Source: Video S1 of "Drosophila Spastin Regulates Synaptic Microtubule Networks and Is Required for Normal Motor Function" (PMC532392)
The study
The authors delete or overexpress the Drosophila version of spastin, a gene mutated in a human inherited walking disorder (hereditary spastic paraplegia). Spastin is an AAA ATPase related to the microtubule-severing protein Katanin. They examine larval neuromuscular junctions and adult behaviour.

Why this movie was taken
It is part of the description of adult motor behaviour. Live adult flies are filmed moving in a vial, in ordinary colour video with no fluorescent marker. Three segments follow one another: (1) control WCS flies (Canton S backcrossed to white), one female and one male; (2) one female homozygous for spastin5.75, a deletion of the whole gene (it also removes the end of the neighbouring gene Rox8); (3) spin-GAL4/UAS-spastin; spastin5.75 flies, in which a weak driver active in neurons and muscles expresses Spastin in the mutant background, two males, then one female. The fly is turned upside down at some points. The frames where segments change are not given. "Auto++" and "1/60" are printed on the frames; they look like camera settings, not a clock. No time scale or scale bar is given.

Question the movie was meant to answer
How do adult flies of these three genotypes stand and move in a vial, and do they differ?

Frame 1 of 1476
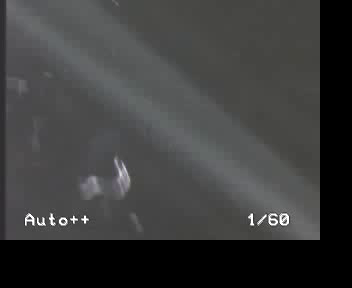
The system is the adult fly's walking machinery. Six jointed legs are moved by muscles, which are driven by motor neurons in the thoracic ganglia, and sensory neurons in the legs report load and joint angle back to those circuits. In healthy flies, walking usually alternates two tripods of legs, while claws and adhesive pads on the feet hold the body to smooth walls, even upside down. Each motor axon must carry cargo along microtubules to distant terminals, where glutamate release makes the muscle contract.

Spastin is relevant because its relative Katanin cuts microtubules, so Spastin probably remodels the microtubule arrays in axons and terminals. Deleting it could weaken transmission, leg coordination or grip. Comparing the deletion with flies given Spastin back in neurons and muscles tests whether Spastin loss causes any defect, which matters because the deletion also clips Rox8.

By the segment order, this opening should belong to the control flies, which set the normal standard for stance and climbing. No fly can be made out with confidence yet: the frame shows the slanting vial wall and glare, with no recognisable body, wings or legs. Posture, gait and grip therefore cannot be judged at this point.

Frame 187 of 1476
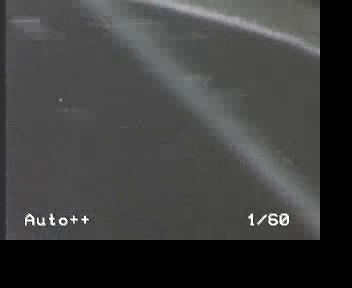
The control flies run, turn sharply and, near the end, one leaves its place almost instantly, so their motor circuits, leg muscles and foot grip are working strongly. A title names the wild-type WCS pair and calls them fast. Early on, flies cross the view within a few frames; at the bright vial plug, both then move at once, one along the fibres and one along the vial edge.

Later a single fly holds the wall, seen from above with its wings folded flat. Its pale eye fits the white background. Its head swings roughly 40 degrees to its own left within three frames, and it then stands with a foreleg stretched ahead. Within another three frames it vanishes, while the debris around it keeps exactly its place. Camera movement therefore cannot explain the loss; a jump or take-off is most likely, although an edit in a steady shot cannot be fully excluded.

The leg push and wing beat are too quick to be caught, but a second caption lists flying and jumping. In other work, giant-fibre neurons drive such escapes by exciting jump and flight muscles together (PMC6469880). This speed is the standard for judging the spastin mutant.

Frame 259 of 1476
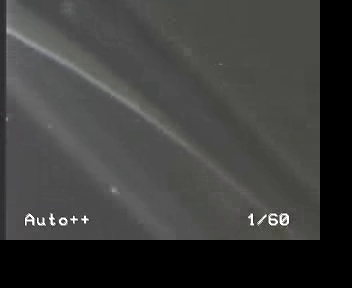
The control flies probably keep dashing through the vial, too fast and too far out of focus for gait or posture to be read. A faint, brownish patch of fly-like shape appears on another wall, shifts and fades; it is probably a defocused fly, although no legs or wings can be made out.

A bright, elongated streak, close to a fly's length and with the same warm colouring as the flies seen earlier, then shoots along the vial edge and is gone within about six frames. A similar pale-to-orange shape crosses most of the view shortly afterwards in under ten frames and leaves at the side. The vial's edges shift much less over the same frames, so these are probably control flies running, jumping or flying past and not the vial swinging.

No wing beat, leg push or landing is resolved, so the kind of movement stays open. Handling could have triggered it: in other work, jolting a vial excites leg mechanosensors and antennal gravity sensors, and healthy flies respond by climbing or jumping. Such bursts support the caption that calls the controls fast.

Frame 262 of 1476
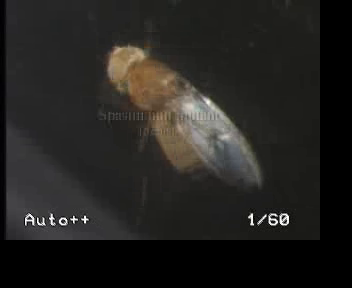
The movie now cuts to a spastin mutant, so the sudden appearance of a large, sharp fly is an edit and not a movement. A half-formed title seems to read "Spastin null mutant", which fits the second segment: a female lacking the whole gene. Her eye is pale, as in the control, so that feature does not separate the genotypes.

Her wings lie back along the body, but the abdomen shows beside them instead of being covered. An oblique view could produce this, or the wings may be held slightly away from the abdomen; one posture cannot show weak wing-hinge muscles. Only faint, thin lines beneath her could be legs, so stance and grip remain unreadable.

If Spastin loss disturbs microtubules in motor axons and terminals, the most telling signs would probably be poor leg placement or weak support of the body. Neither can be judged yet, and she barely moves over these first frames.

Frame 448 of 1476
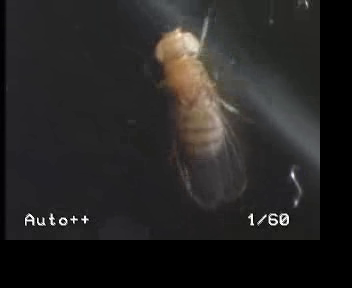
The spastin-null female can walk: her motor neurons still drive leg muscles well enough to hold her on the vial and carry her forward. Her visible legs change position, with a foreleg ending up stretched ahead of the head and another leg reaching out and back. Late in the interval, a curled mark on the wall slips from just ahead of her head to beside her wing tips, so she advances by about her whole length, wings included, within a few dozen frames.

Some axonal delivery and transmission must therefore survive without Spastin, perhaps because Katanin or other microtubule regulators partly substitute. The caption credits her with walking, climbing and hanging but not jumping or flying; no attempt at either is visible, so that loss rests on the caption.

Seen from above, her wings lie folded over the abdomen, so the uncovered abdomen noted earlier came from the oblique view. The legs on her other side are too faint to judge tripod coordination or weakness.

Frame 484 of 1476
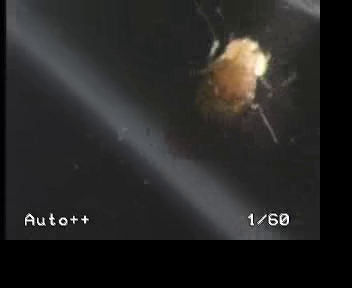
The spastin-null female keeps walking and steers to her right, so her motor circuits can still change heading as well as drive steps. A speck on the vial slips from beside her head to beside her thorax, showing real progress despite camera motion, and the turn is sharpest late in the interval. Her right middle leg reaches out and then draws back, while her left foreleg, hidden earlier, stretches ahead of the head. Turning probably comes from unequal stroke length or timing on the two sides, set by descending brain signals acting on the thoracic leg circuits.

Her abdomen and wings dim and foreshorten while head and thorax stay bright, so she is probably pitching front-end up as she climbs, though lighting and depth of focus contribute.

A right leg, probably the hind leg, is repeatedly stretched out behind her. It could be finishing a normal push or trailing weakly; without a full step cycle, dragging cannot be concluded.

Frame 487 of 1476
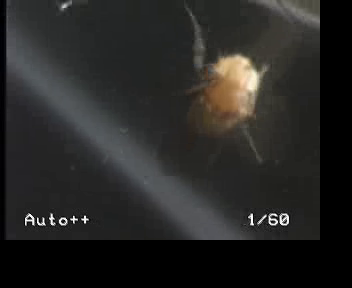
The spastin-null female is mainly holding her stance over these three frames, and no new forward progress can be credited to her. Her body, her outstretched legs and the vial edge all shift together in nearly the same direction, so vial or camera movement carries most of the displacement. Her left foreleg stays extended ahead and the leg behind her stays straight at almost the same angle. Motor neurons are therefore probably keeping these leg muscles under steady tone, and the feet probably keep their grip as the view moves.

One possible step is seen on her right side, where faint leg segments beside the head and thorax disappear from their spread position. That leg may have been drawn in, but blur could also hide it.

The trailing leg still cannot be called weak, because no full cycle of lifting and placing it falls within so short an interval.

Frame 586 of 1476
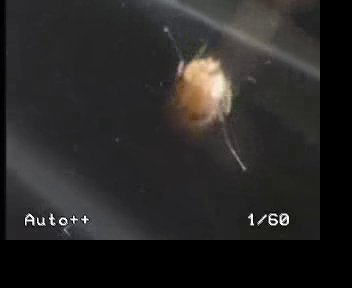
The spastin-null female is actively stepping again, with her motor neurons driving legs on both sides through flexion and extension. A foreleg reaches far ahead, the front legs draw in close to her head, and then two legs reach forward again. On her right side, a leg folds against the body twice and stretches straight behind her after each fold, ending fully extended. If this is one leg, it is not simply dragging: flexor and extensor motor neurons probably alternate, as in a normal swing and push. Middle and hind legs can't be told apart securely, so hind-leg weakness remains possible.

A hooked mark falls behind by more than the width of her thorax, which suggests progress, though turning of the vial could contribute. Her abdomen comes into view once and then foreshortens again, so her tilt toward the camera changes. She neither jumps nor opens her wings, but tripod timing remains unresolved.

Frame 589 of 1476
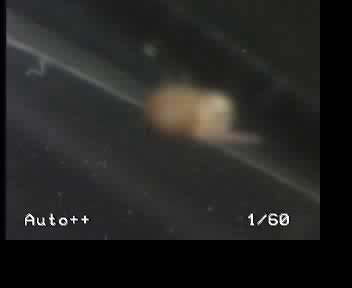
No behaviour of the fly can be read from this change, because the movie has almost certainly cut to another shot. Her body axis, the vial edge and the wall marks are all replaced at once within three frames, so this is not a jump or fall, and it does not contradict the caption's claim that the spastin-null female cannot jump.

The fly now lies roughly along the vial edge, with one blunt, pale streak projecting beyond the body. It could be a leg or a wing tip, but defocus hides joints, feet and wing outline, so support and grip can't be judged.

Her genotype is also unconfirmed. No title is visible, so this is probably another view of the mutant, but it could be the start of the flies given Spastin back. That distinction decides whether any later vigour shows residual function without Spastin or rescue by it.

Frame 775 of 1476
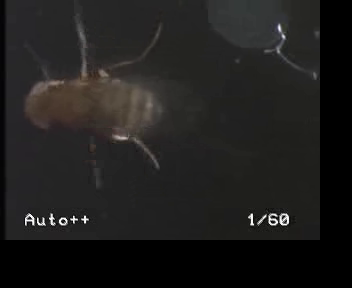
The spastin-null female arrives abruptly on this stretch of wall and then walks off with ordered steps. At first she is a defocused shape on another wall; within six frames she is sharp and roughly a body length away, while the wall debris barely moves. No step could cover that, so she probably dropped, perhaps losing grip as the vial was handled; a leap or an edit in a steady shot cannot be excluded.

Seen from above, she stands, then pulls headfirst by about 1.3 body lengths past a forked fibre, most of it in the last 45 frames. Her right hind foot stays planted on the wall for about 30 frames while her trunk moves over it, swings forward by about 0.4 body length within three frames, is planted again, then takes a shorter step and holds. This is full swing and stance, with the claws and pads gripping, and it argues against a leg that simply drags. Right middle legs also alternate between folded and reaching out.

Her abdomen is banded to a pale tip without a male's dark end. Since the rescue segment starts with males, this favours the mutant. If so, ordered stepping survives without Spastin.

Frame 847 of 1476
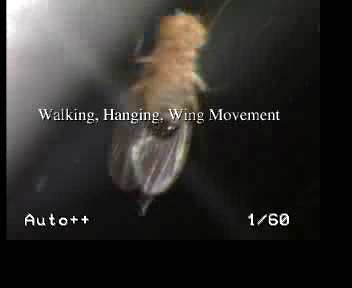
The movie has now cut to a fly given Spastin back in its neurons and muscles, and this male holds the vial wall and steps while turning. The title names the spin-GAL4 rescue flies, males first, and his dark abdominal tip fits; the title also supports the earlier view that the preceding shots showed the mutant.

His pale belly and leg bases lie in front of his wings, so we see his underside, probably through the glass he grips. That fits the "hanging" in the caption, though gravity's direction is unknown. His legs change between spread and drawn-in positions and his heading swings steadily toward his own right, while different debris passes him; vial rotation could contribute to both.

A second caption credits wing movement. The wing outlines overlap differently between glimpses, but changing view could explain that, and no beat is resolved. If Spastin does improve movement, its loss, rather than the clipped Rox8, would be implicated; these steps alone don't show it, since the mutant also walked.

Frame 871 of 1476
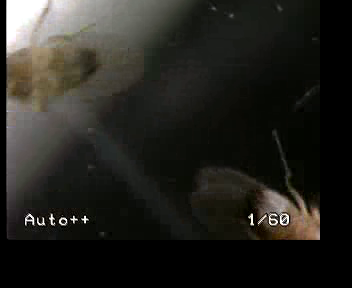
Both rescue males are walking and steering, with their leg circuits driving turns in different directions. The first male swings through roughly a right angle as a second dark-tipped male comes into view above him; seen from below, this turn is toward his own left. The second male rotates the opposite way, and each moves headfirst past nearby specks as the two separate. One camera movement or vial roll could not easily produce all of this, so the turning looks real.

At their closest, the first male stretches two legs on his right, the outer side of his turn. This fits longer outer strokes probably set by descending brain signals, though a leg tip also comes near the other male's wing. Male flies taste rivals with their feet, but no contact can be confirmed.

The wings trail over the back without a resolved beat, so the captioned wing movement remains unverified. The mutant also turned, so these manoeuvres are compatible with rescue but do not establish it.

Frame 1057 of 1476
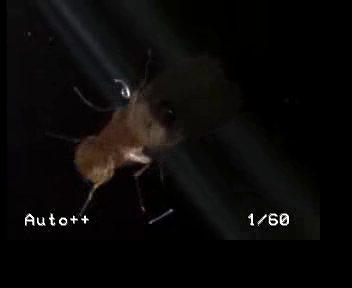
This rescue male keeps turning and walking across the wall, then props himself on widely spread legs and pushes his body forward. Seen from below, he continues swinging toward his own left through well over a right angle, from facing away to heading along the vial, before turning partly back; new debris keeps coming into view, although camera movement adds to this. His dark abdominal tip fits a male, and as the view seems to follow him he is probably the first one.

Once he is in sharp focus, he pauses. Late in the interval his head advances by roughly its own width past a hooked fibre and a small rod, which keep their spacing. One foot on his right stays beside the rod while that leg changes angle, and his left hind foot also barely moves against the debris. That is a stance phase: leg muscles probably move the body over feet held by claws and adhesive pads. Meanwhile a foreleg is repositioned ahead of the head.

If the right leg is a middle leg, it and the left hind belong to one tripod, but timing is unresolved. The wings look broader, probably from foreshortening. The null female also walked, so rescue remains unproven.

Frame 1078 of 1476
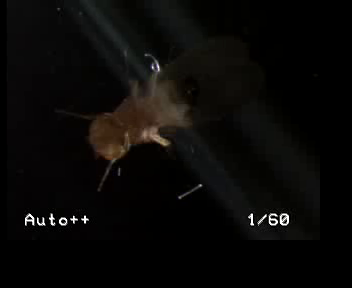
The rescue male takes a small step forward and then mostly holds his ground while repositioning individual legs. His head gains perhaps a quarter of its width on the hooked fibre and the rod early in the interval, then keeps nearly constant spacing; the rest of his shift is shared with the debris, so it comes from vial or camera movement.

During the advance, a left leg, probably the middle one, keeps its foot in place beside the fibre while the body moves, as in stance. It then disappears and a leg reappears closer to the fibre, so it probably lifted and was reset, if it is the same leg. His right foreleg moves off a small speck and then stays put, while the left foreleg is redirected sideways later.

These staggered changes suggest slow, leg-by-leg control, perhaps guided by load and touch sensors, although tripod timing remains unresolved. The right leg near the rod fades beyond its femur, so lift-off and defocus can't be separated. His wings stay trailing, without a visible beat.

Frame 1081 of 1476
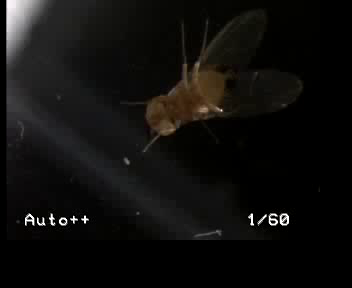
The movie has probably cut to a new shot of a rescue fly, so the abrupt wing opening is not an observed movement. The debris and vial edge are replaced together with the body's position, and the fly then barely changes. The title lists two males and then one female, and this fly's broad, pale belly looks fuller than theirs, so she is probably the female. A dark patch behind the belly does not settle it, because in other work the last female abdominal plates vary from light to male-like dark (PMC3757066).

Seen from below, both wings are now held apart behind the abdomen, flat and sharply outlined, instead of trailing over the back. This is the first clear open-wing posture, so it supports the captioned wing movement more than earlier views did, but no beat or opening is seen. Small wing-hinge muscles that set wing position probably hold it; a display, flight preparation or faulty folding could look the same.

Both forelegs reach ahead and two left legs extend sideways, while a right leg is folded near the body. Such a wide stance suggests maintained leg-muscle tone, but not yet rescue.

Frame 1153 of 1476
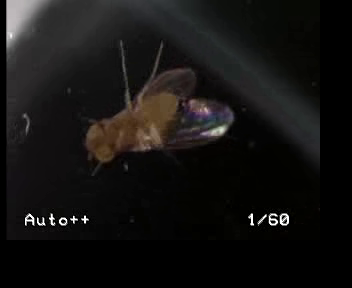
This rescue fly, probably the female, makes a brisk turn and then corrects it, so her leg circuits can switch steering direction within a short stretch. Nearby debris keeps its layout while her head swings toward her left around a fairly stationary abdomen, by roughly 40 degrees. She then turns back right and finally pushes headfirst past the small rod. Over the whole interval her head gains more than its own width on the debris, so vial movement cannot explain it all. A left leg, probably the hind one, sweeps backward during the left turn and is later reset, while another stays braced outward; unequal strokes on the two sides probably produce the steering.

Her wings stay parted through these headings, supporting a held posture. The right wing, on the outer side of the turn, splays from the body during the left turn while the left trails closer, and their membranes begin to show thin-film interference. Hinge muscles probably adjust wing angle, but body roll could contribute and no beat is resolved. The null female's folded wings differ, and the two flies are probably of the same sex, yet one posture doesn't prove rescue.

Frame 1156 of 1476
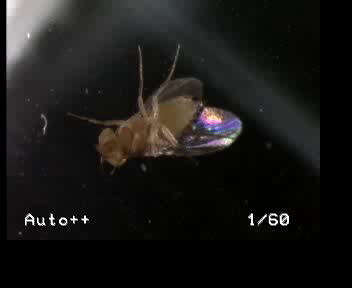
The rescue female is pushing her body over planted feet, a brief stance phase. The fibre, rod and specks all shift together, so most of her displacement is shared with the vial or camera. Relative to them, her head and wings gain perhaps a third of a head width forward and toward her right. The tips of the two outstretched left legs move much less, and a right foreleg tip beside the head stays near its place. Adhesive pads and claws probably anchor these feet while motor neurons drive the leg joints to shift the trunk.

The left foreleg now reaches ahead, and a folded leg segment lies beside the abdomen. Both the fly and debris sharpen abruptly, so these legs may have been there already, lost in image compression; no swing can be credited.

The parted wings keep almost the same arrangement, and their stronger interference tints need only a sharper view or slight tilt. Wing beating remains unseen.

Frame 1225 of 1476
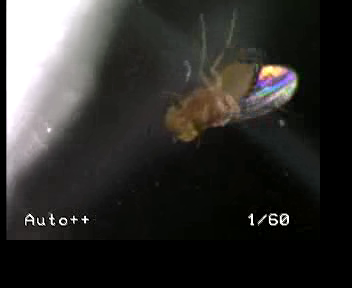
The rescue female first holds still and then walks well past the debris on the wall, turning one way and then back, so her leg circuits sustain both propulsion and steering. The fibre that lay ahead of her ends up beside her thorax, while a speck beside her head falls back to near the wing tip. These marks keep nearly the same layout, so this is real progress, more than half a body length despite the vial moving.

She swings left by about 35 degrees, crosses the fibre, then swings right by slightly more. The left foreleg draws in and then reaches sideways and forward, and right legs appear in turn. Two left legs look similarly outstretched at the start and end, yet their feet have moved along the wall; those legs must have stepped.

The right wing again splays during the left turn and then trails closer, so the posture may be coupled to turning, though body roll remains possible. No wing beat is resolved. The mutant walked too, so rescue remains unproven.

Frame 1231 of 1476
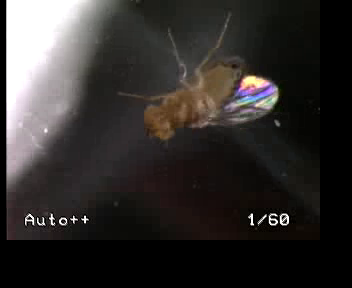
The rescue female is taking a clear forward step, and for once all three left legs are visible, so fore, middle and hind can be told apart. The middle foot jumps ahead by about a head width early on, then stays put against the wall debris while the body keeps advancing: swing, then stance. The hind foot hardly moves relative to the debris throughout, so it probably stays gripped. Alternating middle and hind legs is what tripod walking predicts, and a foreleg that reaches forward after the middle leg lands would fit the usual back-to-front order. When the foreleg lifted is uncertain, because a blurred object, probably a finger, may have hidden it.

Her head gains roughly half its width on the debris, with a slight turn left. The passing object provokes no jump, and her parted wings show no beat. This is ordered stepping with Spastin restored, but the null female also planted a hind foot, moved her body over it and swung it forward, so a clean step alone does not separate the genotypes.

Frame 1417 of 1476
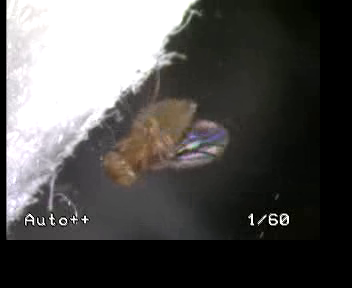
The rescue female approaches the fibrous vial plug headfirst, turns away and returns, twice, and then travels along its edge, so her leg circuits sustain repeated walking and steering. Her first turn away is about 70 degrees toward her own right, after which she advances roughly half a body length past a looped fibre; the second is about 50 degrees. Later, if curled plug fibres are correctly matched, she passes them by about a body length. Left legs stretch toward the plug while other segments lie folded beneath the thorax, fitting alternating extension and flexion.

The view follows her without an evident break, so this is the same individual as before. Seen squarely from below, her abdomen tapers to a pale point between two dark patches, unlike the males' solid dark end, which fits the female listed last. She makes a fair match for the null female, who also walked.

Each time she faces away from the plug, the left wing, on the outer side of that turn, stands out plainly from the abdomen; when she turns back, the left wing is less splayed and the right shows strongly. Hinge muscles may adjust wing angle with steering, but body roll could mimic it, and no beat is resolved.

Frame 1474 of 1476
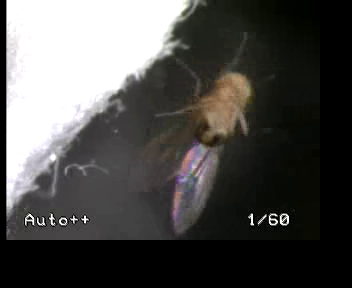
The rescue female pivots sharply on her legs, turning toward the plug and then past it to face away. She first edges along with one or two legs held out to the plug, then a near foreleg reaches for the fibres. The head swings by roughly 150 degrees toward her own left, mostly within about two dozen frames, and leaves a curled fibre whose shape and place barely change, so the turn is real. During the burst a straightened leg spans from mid-body to the plug edge, which fits a pivot around a gripping foot, with unequal strokes on the two sides. Afterwards several legs are spread again.

A dark rear to the abdomen comes into view only as the pivot changes the viewing angle, in one unbroken shot, so it is probably the pigmented last back plates and not a sign of a male. The right wing, on the outer side of the turn, swings out from the body early in the pivot. Afterwards one wing shines while a brownish fan beside it is probably the other, held apart; no beat is resolved.

Such agile turning agrees with rescued motor function, but the null female also walked and turned, so these clips alone cannot measure the benefit.

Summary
Fly walking depends on motor neurons driving leg muscles, leg sensors reporting load and position, and feet gripping the wall. Spastin probably supports this by remodelling microtubules in motor axons and terminals, which the movie cannot show. Times are frame numbers, as no clock is given.

The control flies (1 to about 259) run, turn and dash past; one vanishes within three frames of standing while the debris stays put (175 to 178), probably a jump or take-off. The spastin-null female (about 262 to 781) stands, steps and turns with folded wings, probably drops suddenly (about 631 to 637), then walks with a hind foot planted and swung in turn (724 to 775). Flies given Spastin back (from about 784) grip the wall, viewed from below. Two males turn in different directions by 871, and one advances over planted feet near 1057. One unbroken shot from 1081 shows a single fly, probably the female, with parted wings, steering, stepping (1231), visiting the plug and pivoting by about 150 degrees before 1474. No wing beat is resolved in any genotype.

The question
The movie answers partly. The null female walks and steers with complete hind-leg steps (448, 484, 724 to 775), so losing Spastin does not abolish adult walking. The rescue flies also walk and turn (871, 1057, 1231, 1474); stepping alone does not separate the two. The main visible difference is the control's dash and probable take-off, which neither other genotype shows; captions say the null neither jumps nor flies, and the rescue caption lists wing movement but neither. Rescue female and null female also differ in wing posture. With one null female, few rescue flies, a moving vial and brief control views, the pictures are compatible with partial rescue but cannot establish it.

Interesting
1. The rescue female holds her wings parted, while the null female's look folded and the rescue males' trail. The outer wing seems to splay in turns: the right in left turns (about 1117, 1192, 1453), the left after right turns (about 1264, 1333). Wing-hinge muscles may regain drive, or the driver may disturb resting posture. Turn coupling is uncertain because body roll could mimic it. Test with high-speed video from two angles, including driver-only and UAS-only controls.

2. The null female relocates by roughly a body length within six frames (631 to 637), probably a fall, yet soon afterwards her hind foot plants and swings normally. Grip or adhesion might fail before stepping does. Confidence is low: it is one event, and an edit or a leap is possible. Count falls from inverted vials and track footfalls in many flies.

3. The control probably took off, and neither other genotype was seen to. Jump and flight in other work are driven by the giant-fibre pathway (PMC6469880), which may need more Spastin than walking, or Rox8 damage may contribute. Test giant-fibre responses with stronger, neuron-only or muscle-only Spastin, and with Rox8 restored.

